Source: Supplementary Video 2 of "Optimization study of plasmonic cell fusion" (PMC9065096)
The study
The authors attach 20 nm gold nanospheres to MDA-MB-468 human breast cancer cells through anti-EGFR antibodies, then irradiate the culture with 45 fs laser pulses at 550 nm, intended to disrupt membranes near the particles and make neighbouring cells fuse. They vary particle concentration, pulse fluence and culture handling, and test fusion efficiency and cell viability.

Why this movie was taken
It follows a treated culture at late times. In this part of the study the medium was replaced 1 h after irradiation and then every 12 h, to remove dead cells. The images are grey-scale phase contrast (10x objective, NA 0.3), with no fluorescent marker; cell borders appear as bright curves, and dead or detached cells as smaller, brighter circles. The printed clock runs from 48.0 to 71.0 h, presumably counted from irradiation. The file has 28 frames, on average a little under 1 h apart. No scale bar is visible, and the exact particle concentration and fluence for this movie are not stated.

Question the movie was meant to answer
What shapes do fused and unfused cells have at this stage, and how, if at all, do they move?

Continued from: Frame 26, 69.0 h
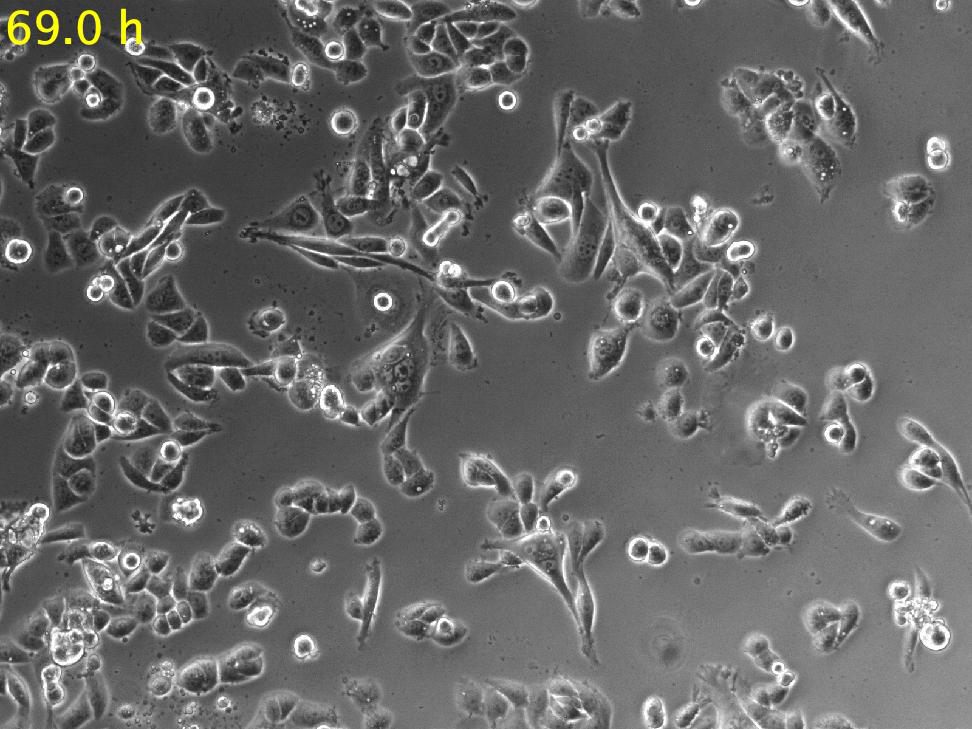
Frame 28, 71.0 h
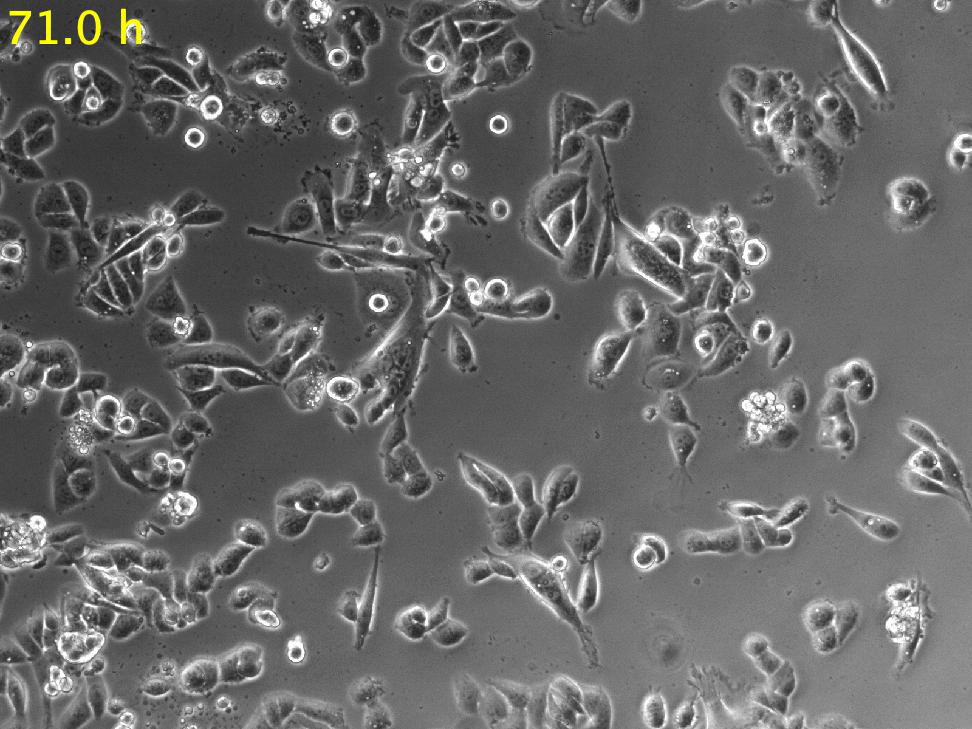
The central giant contracts again: its upper arm thins to a thread by 70.0 h while the body shortens and thickens, leaving a compact, granular oval at 71.0 h. The thread still reaches the small cells above, so adhesion there probably holds as actomyosin draws the contents back. The lower-middle giant narrows from triangle to spindle with a ruffled foot, and the giant left of centre also slims.

The giant that had been a sphere respreads as one very wide, thin sheet at 70.0 h, with only its two earlier small neighbours beside it and no surviving extra daughter in view. By 71.0 h the sheet is gone and a mass of bright blebs lies in its place, probably apoptosis, with both neighbours intact. Rounding, respreading without lasting division and then death would fit mitotic slippage, although nothing here reports the chromosomes. The large round cell near the right margin also turns granular and blebbed by 70.0 to 71.0 h. A small cell beside the central giant breaks into blebs too.

No fusion is evident. Over these 23 h, giants prove motile but shape-shifting: most stay near where they began, while the lower-middle giant ends about a fifth of the field's width from its start. Unfused-looking cells mostly remain in bordered islands.

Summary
The movie shows a late-stage mix of giant cells, probably fused, and small, bordered epithelial cells sharing one substrate. The giants repeatedly build a thin front, probably by actin assembly, then lose it, probably as adhesions fail and actomyosin contracts. The central giant is a rod at 48.0 h, opens a lamella by 50.0 h, reverses polarity by 55.0 h, is a wedge at 60.0 h, a spindle at 66.0 h and a compact oval at 71.0 h. The long rod opens a lamella by 55.0 h, is a sphere from 58.0 to 67.0 h, respreads as one thin sheet by 70.0 h and is a mass of blebs at 71.0 h. The branched giant dies between 53.0 and 55.0 h. Small cells rearrange, divide in several probable cases, and die in others; one broad flat cell on the left divides into three at 58.0 h. The textured area, cells plus some debris, grows from about 43 to 61% of the field, mostly on the left. I saw no new fusion, so fusion probably took place before the movie.

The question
Partly answered. Giant candidates have no fixed shape: they appear as rods, spindles, fans, polygons and spheres (48.0, 55.0, 60.0, 66.0 h), and one cell can take several in turn. They move by protrusion, retraction and polarity reversal. Most end near where they began, but the lower-middle giant shifts about a fifth of the field's width, mostly before 58.0 h, and a vacuolated giant nearly left the field by 52.0 h. Unfused-looking cells are small, compact or round, mostly in bordered islands, but some spread lamellae and shift position. Clustered nucleus-like bodies without internal borders support multinucleation; the lower-left giant shows at least ten at 55.0 h, hard to reach by one failed division. In the study's other movie, intact borders are still seen at the 00:10 stamp and wide, many-nucleated areas without borders appear by 00:30, so the treatment can fuse cells soon after irradiation. For the cells here fusion stays unproven: there is no label, no unirradiated control and no footage of this field's early hours.

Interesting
1. The long rod's sphere stays undivided for at least nine hours, while a small neighbour divides within about two (64.0 to 66.0 h). It then respreads without a surviving daughter and dies. A second large round cell at the right margin also ends in blebs. This could be mitotic arrest from surplus centrosomes and chromosomes, then slippage and death. Tracking of the first sphere is clear; the mitotic reading has low to moderate confidence. Test with live H2B and centrin reporters, and ask whether an MPS1 inhibitor shortens the rounding.

2. A flat cell with apparently two nuclei rounds at 57.0 h and gives three cells at 58.0 h that flatten with borders by 59.0 h. In heat-stressed cancer cells, polyploid cells made by fusion or failed cytokinesis divide multipolarly more often than bipolarly (PMC6721694). Small fused cells might thus lose their extra nuclei by division while large ones arrest. The division is clear, the fused origin a guess. Test with two-colour fusion, H2B and centrin reporters.

3. Giants often reverse polarity instead of travelling. Large size may let several fronts compete. The behaviour is clear, the cause a guess. Test with Rac and myosin reporters, comparing two-colour fused cells with equally large, cytokinesis-blocked cells.

